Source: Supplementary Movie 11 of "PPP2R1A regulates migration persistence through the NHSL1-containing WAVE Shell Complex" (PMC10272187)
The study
The authors look for proteins that control how long migrating cells keep their direction, working with the RAC1-WAVE-Arp2/3 pathway that builds branched actin in lamellipodia. Two proteins of interest are PPP2R1A, a scaffold subunit of the PP2A phosphatase, and NHSL1, a Nance-Horan Syndrome family protein.

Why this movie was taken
To test what a C-terminal piece of NHSL1 (fragment 4, without the N-terminal WAVE homology domain) does to random migration. Single human mammary epithelial MCF10A cells, immortalized but not transformed, move on a fibronectin-coated 2D surface. Left panel: cells stably expressing GFP (label "GFP CTRL"). Right panel: cells stably expressing GFP-NHSL1 fragment 4. Images are greyscale videomicroscopy with a 10x objective; GFP fluorescence is not displayed. Red lines are tracks of individual cells. The printed clock runs from 00:00 to 07:20 h; 45 frames, so about 10 min apart. Scale bar 40 µm.

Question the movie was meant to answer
Does expressing NHSL1 fragment 4 change how MCF10A cells migrate, including how they keep or change direction, compared with GFP alone?

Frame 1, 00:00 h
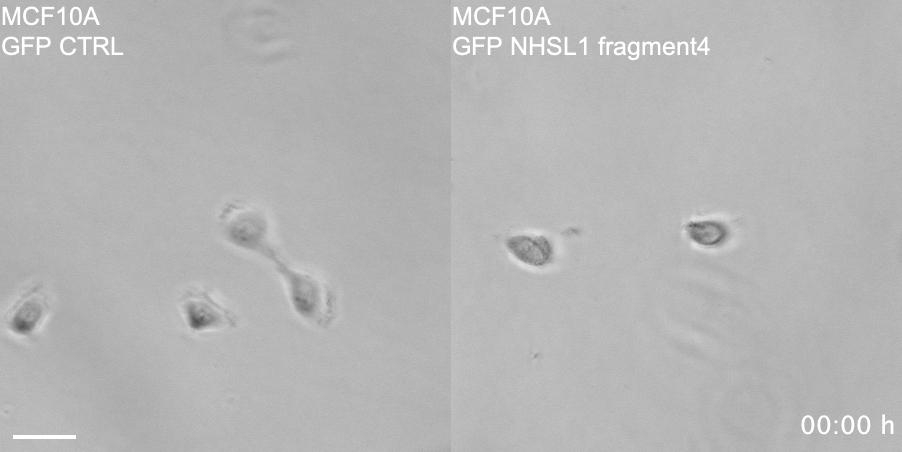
These MCF10A cells crawl as individuals on fibronectin, which their integrins grip. At the front, active RAC1 switches on the WAVE complex, WAVE activates Arp2/3, and branched actin pushes out a lamellipodium, while myosin contraction and adhesion release bring up the rear. A cell keeps its direction as long as feedback renews branched actin at the same edge; when that edge fails or a rival forms, it turns. The experiment asks whether a C-terminal NHSL1 piece lacking the WAVE homology domain alters this memory. It might act as a decoy, binding NHSL1's partners without being able to take WAVE's place in the complex, but that is a guess.

The control cells are already attached and polarised, with ruffled edges marking likely lamellipodia. Two of them remain joined by a thin strand, each ruffling at the end facing away from the other. They are probably daughters of a recent division pulling apart, though a tether left after a chance contact would look similar. The two fragment 4 cells are compact, with only fine extensions and no obvious broad lamellipodium. With so few cells, that may simply be a momentary state. No tracks exist yet, so neither speed nor persistence can be judged.

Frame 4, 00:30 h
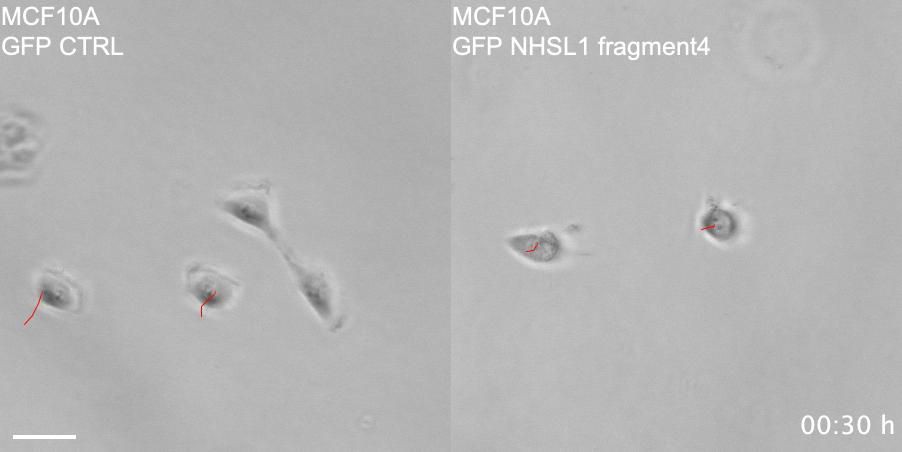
The control cells turn lamellipodial protrusion into net movement. Both tracked cells advance toward the side carrying the ruffled edge, with the dense cell body following, as expected if branched actin keeps being renewed on that side. The outer cell covers roughly 20 µm in 30 min while its broad edge swings toward its neighbour, so the front can shift laterally without being lost. The second cell keeps one wide, ruffled front despite an early bend in its path.

The joined pair, which is not tracked, moves about 10 µm further apart, but the strand holds. Their opposing ruffled ends probably supply the traction, and the tether keeps them from moving as free cells.

The fragment 4 cells shift less, one about 5 µm and the other about 10 µm, and remain compact. The slower one tapers at one end and shows a thin fibre at the other; its partner becomes rounder, with a small ruffled projection. Neither builds a broad, sustained lamellipodium, which would fit weaker or less stable protrusion, but two cells over three intervals cannot separate slow movement from poor persistence.

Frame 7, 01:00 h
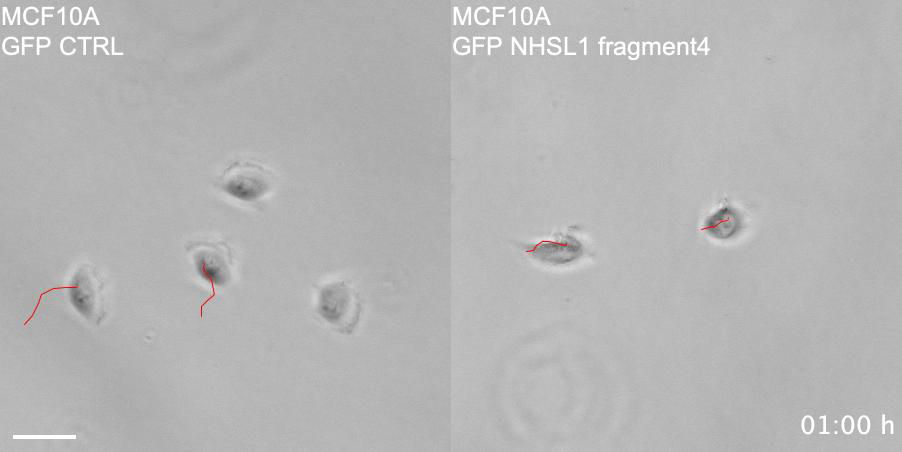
The joined control cells separate, freeing each to crawl behind its own front. The strand is still intact at 00:50 and gone at 01:00, and both cells have shortened into compact fans with ruffled edges facing away from the old connection. Opposing traction probably stretched the bridge until it broke, then tension and myosin contraction drew in the tails; if they are daughters, this is the end of abscission, possibly mechanical. A long bridge is not unusual here: in another control movie of this study, dividing MCF10A daughters ruffle away from each other and stay bridged for about an hour and a half.

The tracked controls keep their lamellipodia and each advance about 17 µm. The outer cell settles onto the new heading set by its swung edge, now broad and perpendicular to travel, so its front was redirected and then maintained. The inner cell veers slightly but stays behind one front.

The tapered fragment 4 cell elongates and moves about 12 µm, trailing its taper, with only small protrusions visible ahead. Its partner stays compact and almost still, shifting only a few micrometres beneath a small tuft of ruffles. The two fragment 4 cells therefore differ, and neither has reversed.

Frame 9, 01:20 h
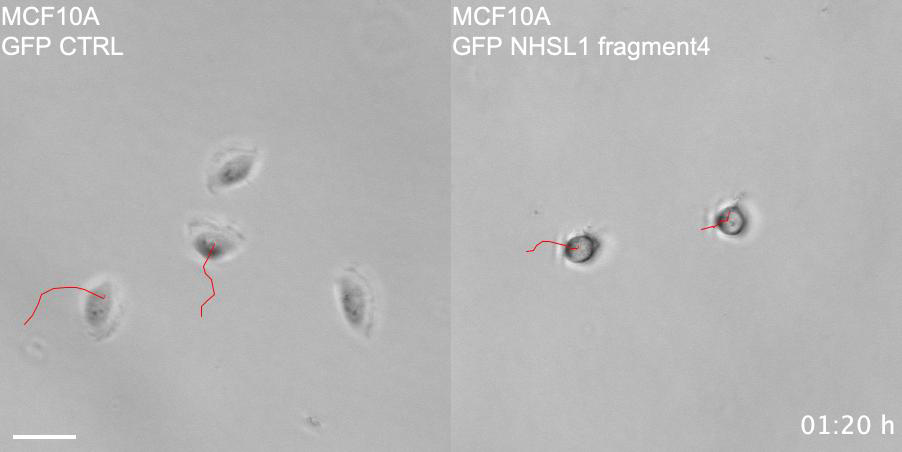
The tapered fragment 4 cell rounds up, withdrawing most of its spread area. It loses its tail and is already compact at 01:10; by 01:20 it has a smooth, dark rim and only small projections. Its body shifts about 15 µm toward its leading end as the tail comes in, so contraction gathers the cell over its forward adhesions. Cortical contraction with adhesion disassembly probably drives this. In other cells, partial loss of adhesion is enough to trigger active, actomyosin-driven rounding in interphase (PMC10165398). Mitotic entry is an alternative, but the small projections that remain argue mildly against it; division or respreading should decide. Its partner does not share the change: it was already compact with a dark rim, and it moves only about 6 µm under the same small tuft.

The controls stay spread and keep renewing their fronts. The tracked outer cell advances about 15 µm, its course curving gently, while the inner one moves a similar distance behind a widening ruffled edge. The freed pair continue to separate and broaden across their direction of travel, so losing the tether did not cost them their polarity.

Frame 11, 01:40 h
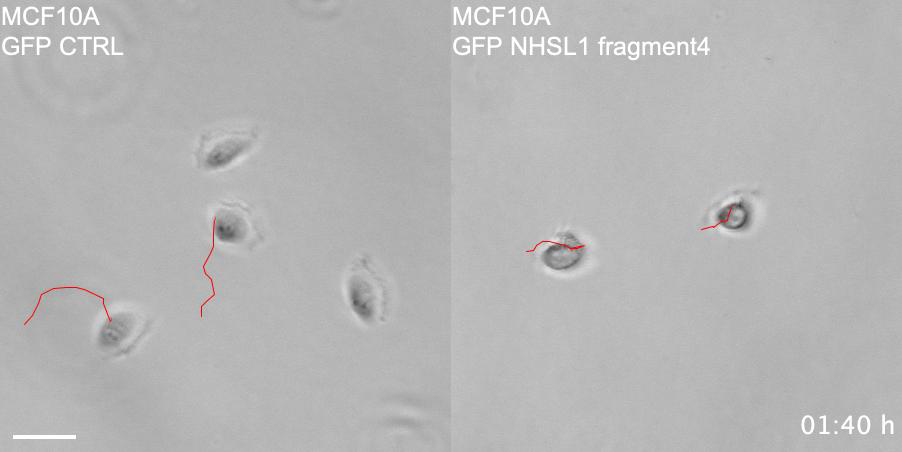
The fragment 4 cells begin to respread without visibly dividing, which weakens my mitosis reading and favours a temporary loss of spreading, although cause remains unknown. The tapered cell turns from a dark sphere into a paler, flatter oval with a small ruffled protrusion on one side. Its body slips back about 10 µm by 01:30, against its earlier heading, then barely moves. Its polarity was probably lost on rounding and rebuilt at a new site, though one reversal does not show a fragment effect. Its partner barely moves: its core is still round, with a thin skirt around it that probably marks new lamellipodial spreading.

The controls turn without collapsing. The outer cell's ruffled edge rotates around its body, bending its path sharply, yet it advances about 20 µm. The inner cell's front also starts to rotate by 01:40, suggesting protrusion favours one flank of the existing edge. The freed pair keep their outward fronts and separate further.

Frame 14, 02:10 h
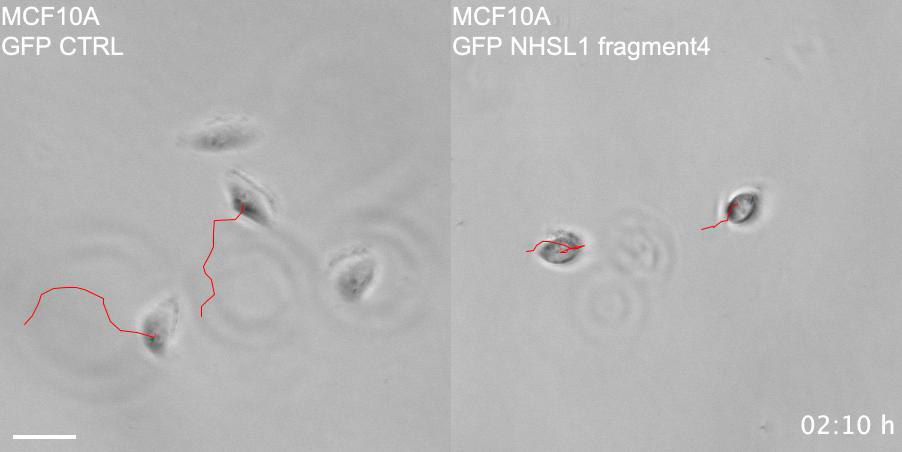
The control cells steer by rotating lamellipodia that stay active, while the fragment 4 cells protrude without committing to a front. The outer control cell covers nearly 30 µm, keeping its front almost crosswise to travel. The inner cell turns onto the flank its front was already favouring, then curves again and slows as its ruffled edge narrows to one long side. One of the freed pair, broadened and still facing outward, now lies close to the inner cell's new path and becomes its neighbour, but no contact is visible, so contact inhibition is not shown. The other freed cell swings its front around its body until it points partly back, so its outward polarity did not last.

Neither fragment 4 cell divides, making mitosis a poor explanation for the rounding. One remains compact, its ruffles confined to one side; its partner extends a protrusion at 02:00 that has largely withdrawn by 02:10. Each shifts less than about 10 µm. Protrusion can start here but is not consolidated, probably through weak adhesion or high cortical contractility; a fragment effect remains unproven.

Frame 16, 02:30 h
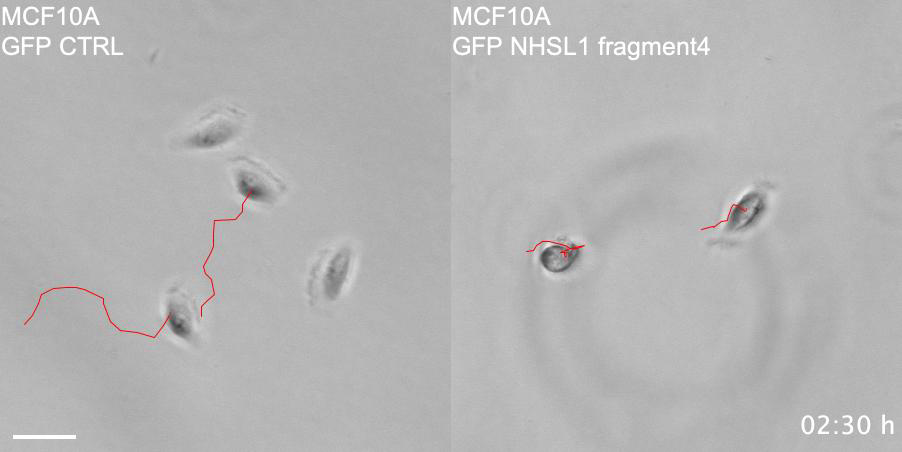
The fragment 4 cells still protrude without establishing a dominant front, while the controls turn by carrying an active one around the body. The formerly tapered fragment 4 cell, which had partly respread, becomes compact and smooth-rimmed again by 02:30, with only tiny projections, so its recovery was not stable. Its partner stays compact until 02:20, then elongates and extends ruffles at both opposite ends. Two competing sites of branched actin assembly would pull against each other, probably explaining why it shifts less than 10 µm. Whether the fragment causes this, or poor adhesion does, remains open.

The freed control cell whose front was swinging completes a U-turn: its broad lamellipodium now faces back toward the other cells, and its body follows by about 10 µm. The outer cell also turns sharply, following its rotating edge for roughly 15 µm. The inner cell keeps one wide front and advances about 10 µm, though its neighbour is now very close, with no clear contact. Controls therefore change direction often too; what differs so far is sustained, productive protrusion.

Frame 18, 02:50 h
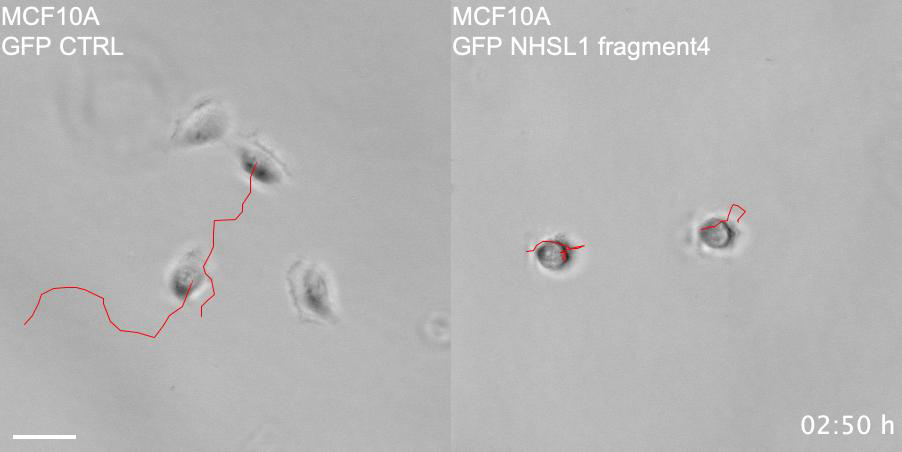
The elongated fragment 4 cell resolves the tug-of-war between its two ends, and one side wins. The far ruffles disappear, and the body moves about 25 µm toward the opposite protrusion, doubling back along its earlier path. Probably the losing end's adhesions let go, so contraction pulled the body over. This cell can therefore move as fast as a control, so I should not describe it as simply unproductive. It does not hold the gain: it is nearly round by 02:50, with only a small ruffle at the new leading side. Its partner stays compact and jitters forward and back by less than 10 µm. So far the fragment 4 cells repeatedly reset polarity, though poor adhesion remains possible.

The controls keep crawling behind persistent edges. The outer cell travels about 25 µm on its new heading but becomes more compact. The inner cell advances roughly 12 µm behind its wide front, while its close neighbour shifts its ruffles and edges away, perhaps responding to proximity. The U-turned cell keeps its front and moves about 15 µm along a curve.

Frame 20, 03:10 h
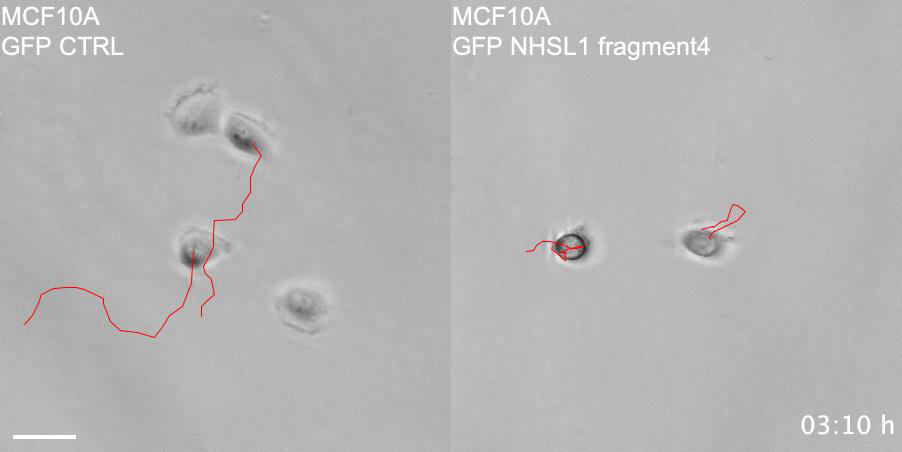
The two fragment 4 cells diverge. The one that doubled back keeps that heading for another 10 µm or so, flattening into an oval with faint protrusions ahead and a thin fibre behind, probably a retraction fibre. My suggestion that it had lost its gain was premature: it rounded without losing polarity. Its formerly tapered partner elongates slightly at 03:00, shifts about 10 µm, then rounds into a sharp-rimmed sphere with small projections. Having rounded like this before without dividing, it probably fails to stabilise its adhesions, though mitosis is not excluded this time.

The outer control advances about 20 µm behind its ruffled edge, which spreads onto a second flank by 03:10. The U-turned cell swings its front sideways again and follows it about 12 µm. The inner cell and its neighbour now lie nearly side by side. The inner cell veers toward it, while the neighbour ruffles only on its far side and withdraws about 10 µm, consistent with contact-biased protrusion, though touching is not certain.

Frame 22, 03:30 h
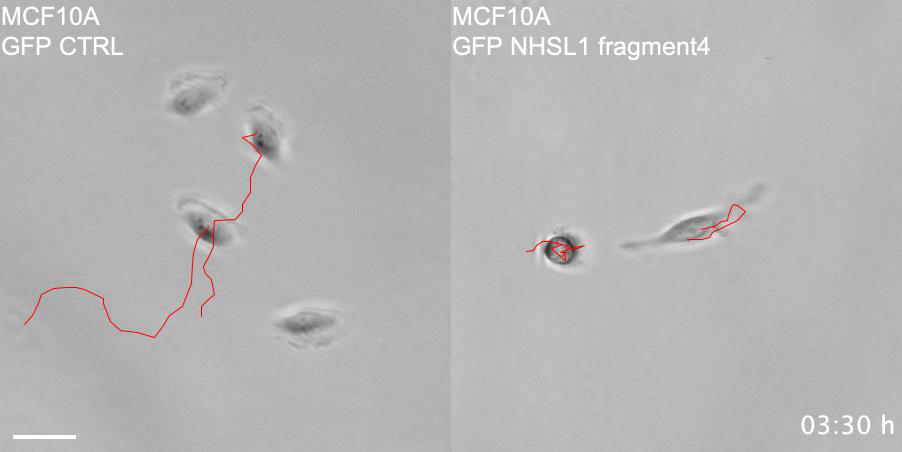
The non-rounded fragment 4 cell gives up its single heading and spreads from both ends, while its partner stays collapsed. By 03:30 it has stretched from a compact oval into a spindle about 90 µm long, with a thin arm toward its partner and a broader-tipped one reaching back over its earlier path, though its body shifts only about 10 µm or less. Such arms need firm adhesion, which argues against generally poor attachment in this cell. It has probably formed two competing fronts, as it did around 02:30. Its partner remains a sharp-rimmed sphere and drifts less than 10 µm, so mitosis is still possible.

The inner control and its neighbour crawl apart by nearly 20 µm, with ruffles facing away from the gap. This supports contact-guided repolarisation, and the earlier veer toward the neighbour did not last. The outer cell first stretches, then gathers its ruffles into one wide edge and follows it about 15 µm. The U-turned cell moves away from the others about 12 µm, broadside behind a ruffled front.

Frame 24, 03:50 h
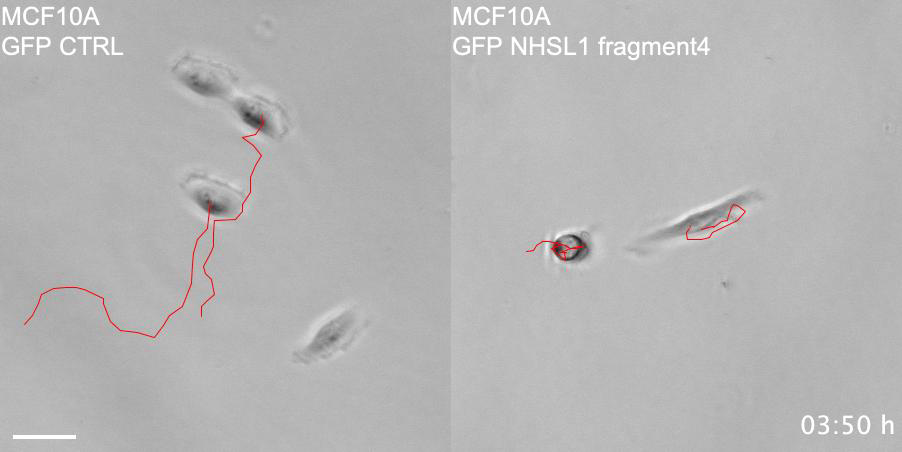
The inner control and its neighbour meet instead of continuing apart, so the separation I took as contact-guided repolarisation was not lasting. By 03:40 their facing ends seem to join at a narrow bridge, still present at 03:50, yet both keep ruffling along their free, outer edges and move roughly 15 µm. Early cell-cell adhesion probably quiets RAC1-driven protrusion at the contact, as seen in other epithelia, but cadherins are not shown here. From now on the inner cell is not moving entirely freely.

The outer cell advances about 15 µm behind one wide front, its heading straightened. The U-turned cell swings its front sideways, moves mostly in the first 10 min, then elongates and slows.

The fragment 4 spindle, about 95 µm long, holds both ends while its body shifts less than 10 µm: firm anchorage without a winner, probably balanced traction. Its partner remains a sphere with small projections, 40 min after rounding and undivided; mitosis stays possible.

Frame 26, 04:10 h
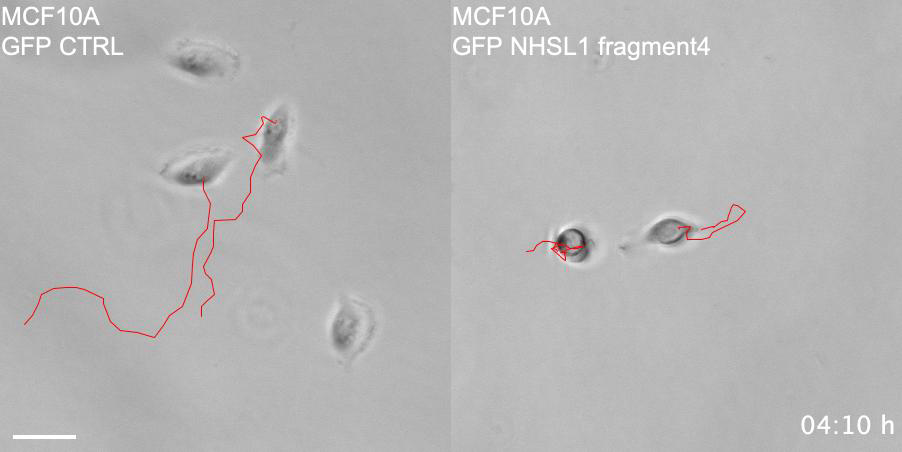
The fragment 4 spindle breaks its stalemate when the arm facing away from its partner lets go. By 04:00 that end has retracted, and the body moves roughly 20 µm toward its partner, so contraction probably pulled it onto the surviving anchor. The winning arm does not mature into a lamellipodium: by 04:10 it has thinned to a fibre with a small tip, and the cell is a compact oval. As around 02:50, its displacement comes mainly from one end releasing rather than from a sustained front. Its partner is still an undivided sphere after an hour. Control MCF10A cells of this study can cleave about half an hour after becoming a smooth sphere with no projections, whereas this one keeps small ruffles, so mitosis is less likely without being excluded.

The inner control and its neighbour lose their bridge by 04:00 and crawl apart by about 25 µm in total, so the contact was brief and left no stable junction. The inner cell turns broadside, with ruffles mostly away from the former contact. The outer cell advances about 20 µm behind its wide front, and the U-turned cell rebuilds a broad ruffled front facing away from the others.

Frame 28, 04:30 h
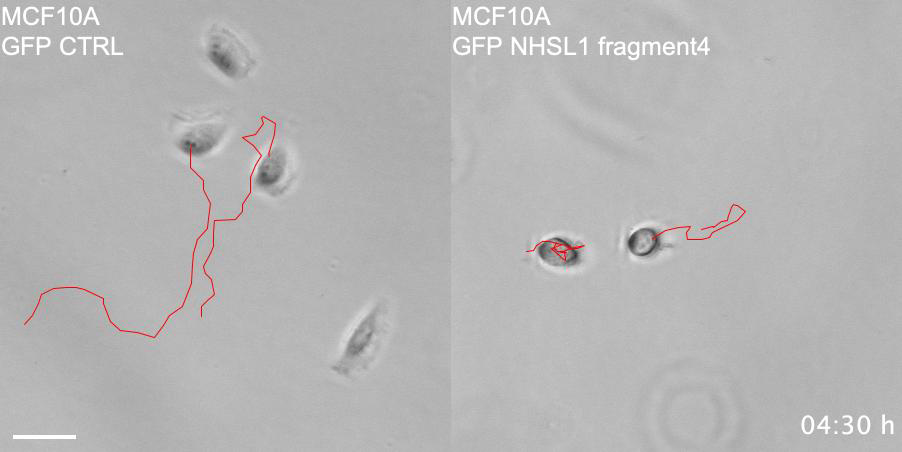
The inner control cell reverses: its lamellipodium settles at the end away from the neighbour it had touched, and the body follows about 20 µm, back alongside its earlier path. Its edge fans out by 04:20 and still leads at 04:30. Contact probably favoured this new RAC1-Arp2/3 front, but spontaneous turning would look the same. The neighbour also turns, stretching a broad end forward and moving about 15 µm. The outer cell holds its wide, crosswise front and advances about 20 µm. The U-turned cell loses its broad sideways front, elongates and shifts about 10 µm toward a small ruffled end.

The former spindle fragment 4 cell travels another 15–20 µm toward its partner while rounding into a dark-rimmed sphere with short fibres behind and only a slight protrusion ahead. It thus keeps its heading without a broad lamellipodium, probably through contraction onto its remaining forward adhesions. The partner, still undivided after 80 min, becomes oval and shifts about 10 µm; respreading seems likelier than the elongation that precedes cytokinesis, but neither is settled.

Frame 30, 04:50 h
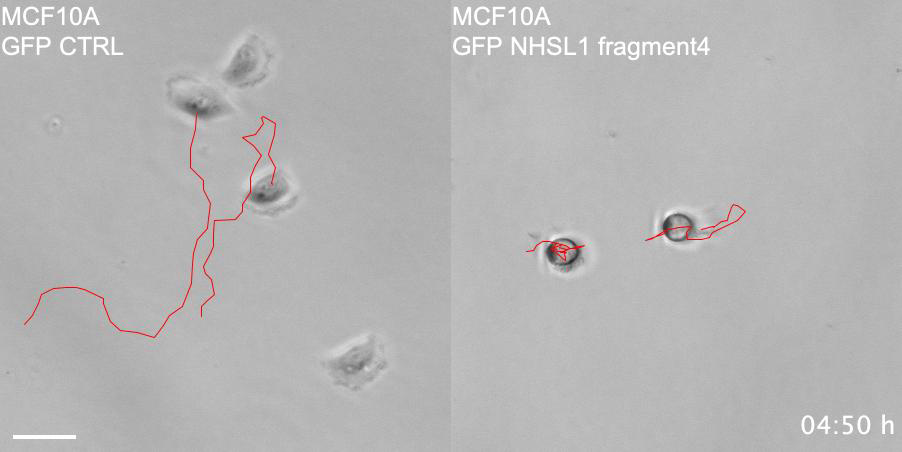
The right-hand fragment 4 cell (the former spindle) abandons its heading toward its partner and doubles back. It elongates by 04:40, then is a dark-rimmed sphere about 20 µm back along its path by 04:50, with only small protrusions on the new leading side. Thin fibres already lay on that side, so contraction probably pulled the body onto old trailing adhesions, though a brief new front could have done so. Its partner shifts only a few micrometres and rounds up again with small ruffles, so the respreading I favoured did not last. It is still undivided after 100 min, making ordinary mitosis still less likely.

The control cells keep converting lamellipodia into travel. The outer cell advances about 25 µm behind a wide front that swings outward as it nears the neighbour. The neighbour ruffles on its far sides and moves away about 10 µm; contact is uncertain. The inner cell holds its reversed front for another 12 µm. The U-turned cell shortens from a spindle by 04:40, then fans out a broad ruffled edge, so it rebuilds a front within about 10 min.

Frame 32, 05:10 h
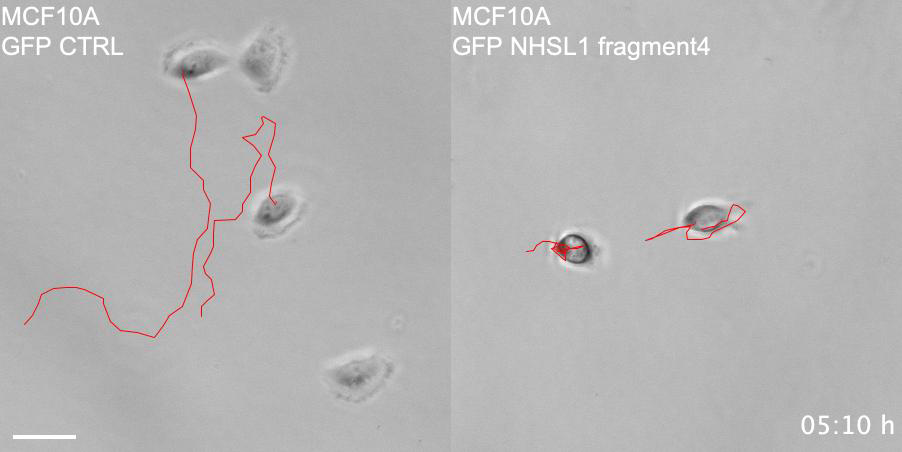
The right-hand fragment 4 cell keeps the heading it took when it doubled back, moving about 20 µm in total. It covers most of that while still a sphere and then flattens into an oval with thin fibres at its ends. Movement before respreading supports contraction onto existing adhesions, though a small front cannot be excluded. Its partner flattens and shifts several micrometres away by 05:00, then rounds up and moves about 13 µm back toward it. It is undivided two hours after rounding, so a normal mitosis is now improbable; unstable polarity and spreading fit better.

The outer control advances about 25 µm and meets the neighbour: by 05:00 each draws out a taper and the tips join in a narrow bridge, still closed at 05:10. The outer cell ruffles on its free side and the neighbour fans out on its own far side, moving about 10 µm. This probably reflects contact suppressing protrusion where they touch. The inner cell continues about 13 µm behind its front. The U-turned cell ruffles almost all around at 05:00, then narrows protrusion to one broad edge, gaining under 10 µm: controls can also lose and restore polarity, but without collapsing.

